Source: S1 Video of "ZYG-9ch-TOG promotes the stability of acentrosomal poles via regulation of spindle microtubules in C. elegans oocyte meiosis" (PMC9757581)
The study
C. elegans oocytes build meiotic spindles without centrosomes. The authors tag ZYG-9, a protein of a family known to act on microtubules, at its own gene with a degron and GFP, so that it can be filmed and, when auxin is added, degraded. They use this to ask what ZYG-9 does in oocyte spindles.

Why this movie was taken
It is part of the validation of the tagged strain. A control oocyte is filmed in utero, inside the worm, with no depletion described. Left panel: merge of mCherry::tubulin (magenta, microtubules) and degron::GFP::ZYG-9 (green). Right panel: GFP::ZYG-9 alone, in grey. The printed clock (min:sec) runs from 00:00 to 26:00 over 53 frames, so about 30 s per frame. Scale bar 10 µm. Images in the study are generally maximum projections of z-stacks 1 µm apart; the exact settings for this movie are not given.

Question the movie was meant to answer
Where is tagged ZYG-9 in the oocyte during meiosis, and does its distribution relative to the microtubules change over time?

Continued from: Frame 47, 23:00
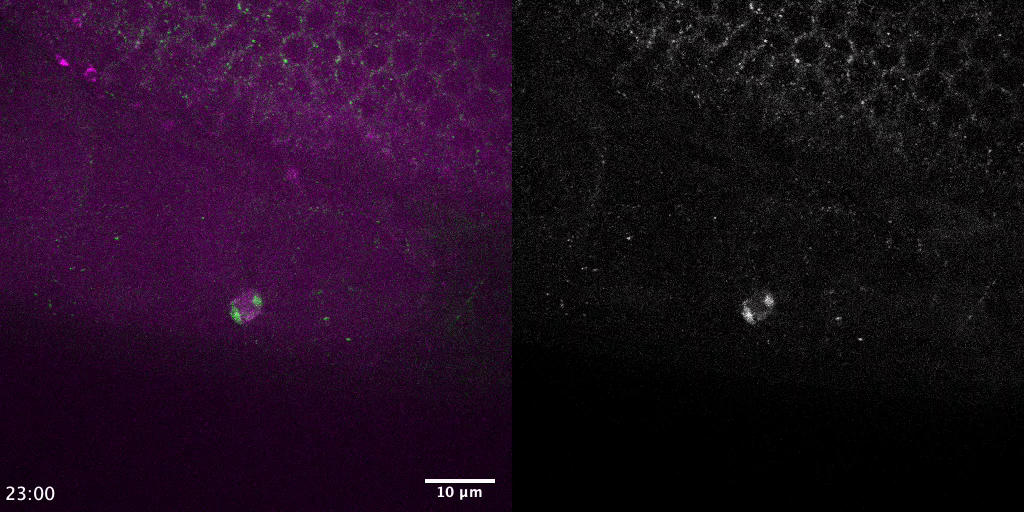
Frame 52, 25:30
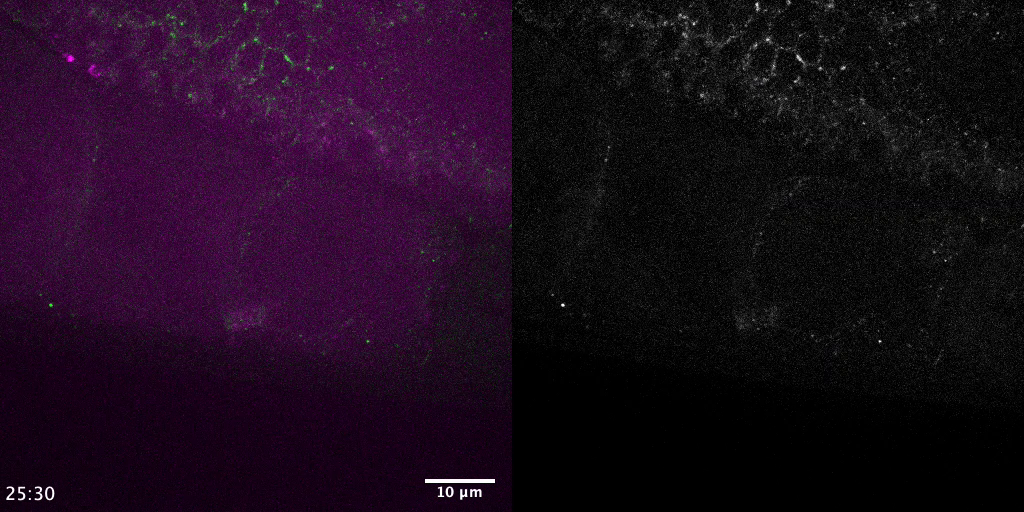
The oocyte's spindle is losing its polar ZYG-9 while its ends move apart, probably as it enters anaphase. The two patches dim by 23:30 and are a weak haze at opposite ends by 24:00. By 25:00 the spindle is a blunt, nearly rectangular body about 6 µm long, with tubulin strongest across its middle and ZYG-9 ends roughly 5 µm apart, compared with 3.5 µm between patches at 23:00. From 23:00 to 25:00 ZYG-9 falls by about 60% and spindle tubulin by about 40%, so both decline, but ZYG-9 now faster. In other work, anaphase spindles likewise lose their poles while parallel microtubules elongate between the separating chromosomes (PMC9851561), but chromosomes are unlabelled and no polar body is visible.

The border rod brightens to 25:00 and the germline signal persists, so depth explains this ZYG-9 loss poorly. By 25:30, however, the rod vanishes and the germline pattern changes, so the final dimming could be a focus shift.

The spindle's axis swings about 20° towards parallel with the outer margin. The row of puncta above it sharpens into an arc that curves around a rounded front mass about 27 µm long, probably the boundary between two oocytes. The spindle lies at the outer end of this arc, so which cell's cortex it faces is unclear.

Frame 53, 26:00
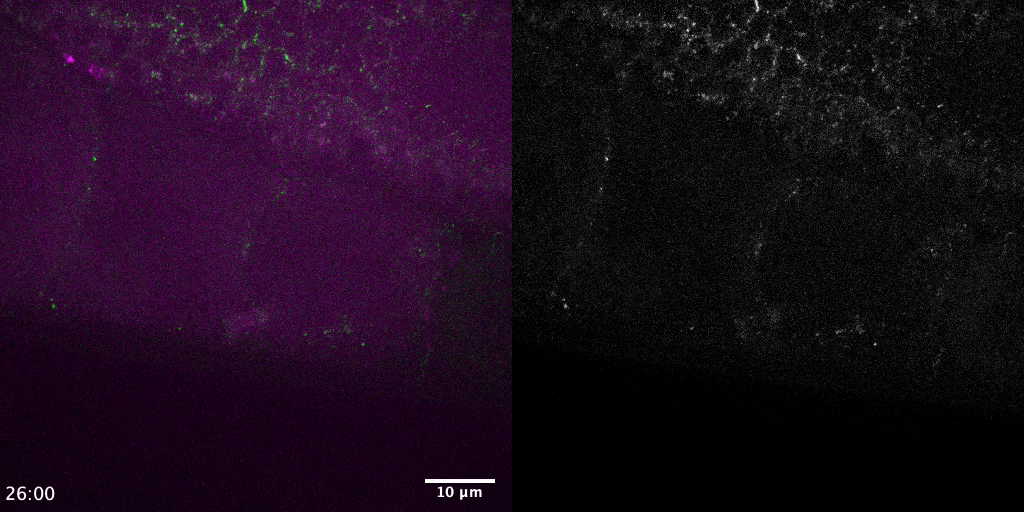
The oocyte ends the movie with a faint spindle whose remaining tubulin and ZYG-9 occupy different parts of it. At 26:00 weak tubulin still fills an oblique, blunt body about 6–7 µm long, whereas ZYG-9::GFP is reduced to two faint hazes at its ends with little between them. Both signals are now about 15% of their peaks, so most of the spindle's microtubules have dimmed too. In other work, anaphase microtubules likewise become concentrated between the separating chromosomes as poles disassemble, so the residual pattern fits the anaphase reading. Without a chromosome marker or a visible polar body, it remains an inference. The germline honeycomb blurs over the same 30 s, so a depth change probably contributes to this last dimming. A small cluster of ZYG-9-channel puncta brightens along the outer margin more than 10 µm away, without a matching microtubule array.

Overall, ZYG-9 is first excluded from the tubulin-filled nuclear zone, then fills the early microtubule region as a haze, marks the tips of the multipolar structure and concentrates at both poles as the spindle becomes bipolar. It then declines together with spindle tubulin, somewhat further once the ends separate. This shows where ZYG-9 is; its role needs the depletion experiments.

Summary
The *C. elegans* oocyte organises microtubules into a meiotic spindle without centrosomes, and ZYG-9 joins them. At 00:00 a nucleus-sized zone about 10 µm across already holds extra tubulin but excludes ZYG-9, probably an envelope beginning to break down. The ZYG-9 exclusion fades from 02:30 to 03:30, as tubulin streaks and a 5 µm bar appear there. A tissue shift then hides the region. At 05:30 a star of early microtubules about 8 µm across, probably from the same nucleus, carries a ZYG-9 haze. From 06:00 to 08:30, microtubules form bars and then a three-armed structure, with ZYG-9 at its tips, as expected if provisional poles are forming. Meanwhile the oocyte row pulls apart and closes again, probably squeezed by sheath cells. By 15:00 the spindle is compact and ZYG-9 overlaps it more strongly. ZYG-9 caps one end by 17:30, with a weaker partner by 18:00. By 20:30–21:00 two facing ZYG-9 bars flank a shortened spindle about 5 µm long that is moving towards the oocyte's outer margin. Both signals then fade, while the ends separate to roughly 5 µm by 25:00 and weak tubulin remains across the middle at 26:00, probably in anaphase.

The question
The movie answers this clearly for the bipolar stage and well for much of the sequence. ZYG-9 changes its distribution relative to microtubules: it is outside the tubulin-filled nuclear zone at first (00:00–02:00), a haze over the early microtubules (05:30–06:30), enriched at the tips of the multipolar structure (07:00–11:30), overlapping compact microtubules (12:30–15:00), then concentrated at both poles, with much less in the middle. The 21:00 frame shows this best. From 21:00 to 23:00 it declines in step with spindle tubulin, then faster to 25:00, leaving two faint end hazes at 26:00. The tip enrichment is dim but well above background; depth changes affect several intensities, including the last dimming. The stages are inferred because chromosomes are unlabelled, and only one oocyte is followed, with a break in view around 04:00–05:00. A second division is not identifiable, and ZYG-9's function is not tested.

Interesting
1. Tubulin fills the nuclear zone at least two minutes before ZYG-9 does. Tubulin entry at envelope breakdown is known (PMC11222656); ZYG-9 may lag because it is larger or held in the cytoplasm. Confident of the opposite contrast, less sure of the cause. Test with inert proteins of different sizes and a nuclear-envelope marker.

2. Spindle tubulin begins falling by 20:30, before most of the ZYG-9 loss; ZYG-9 relative to tubulin rises to 22:00 and then drops. Anaphase regulation might first shed microtubules and then release ZYG-9. Moderately sure of the order, unsure of the cause. Test with a chromosome marker, thicker z-stacks and anaphase-promoting-complex inhibition.

3. The spindle becomes bipolar and shortens without visible ovulation. In other in utero work, oocytes had ovulated before the multipolar stage was scored (PMC9851561). Immobilisation may have blocked it while the meiotic cycle continued. Confident that none is seen in view, unsure why. Test by varying immobilisation and imaging the spermatheca.

4. ZYG-9-channel signal outlines germline compartments and, as puncta, apparent oocyte boundaries, including an arc beside the late spindle. The outlines could mark non-centrosomal microtubules near membranes, or simply cytoplasm; the puncta may be autofluorescent. Test with untagged worms, a membrane marker and auxin depletion.

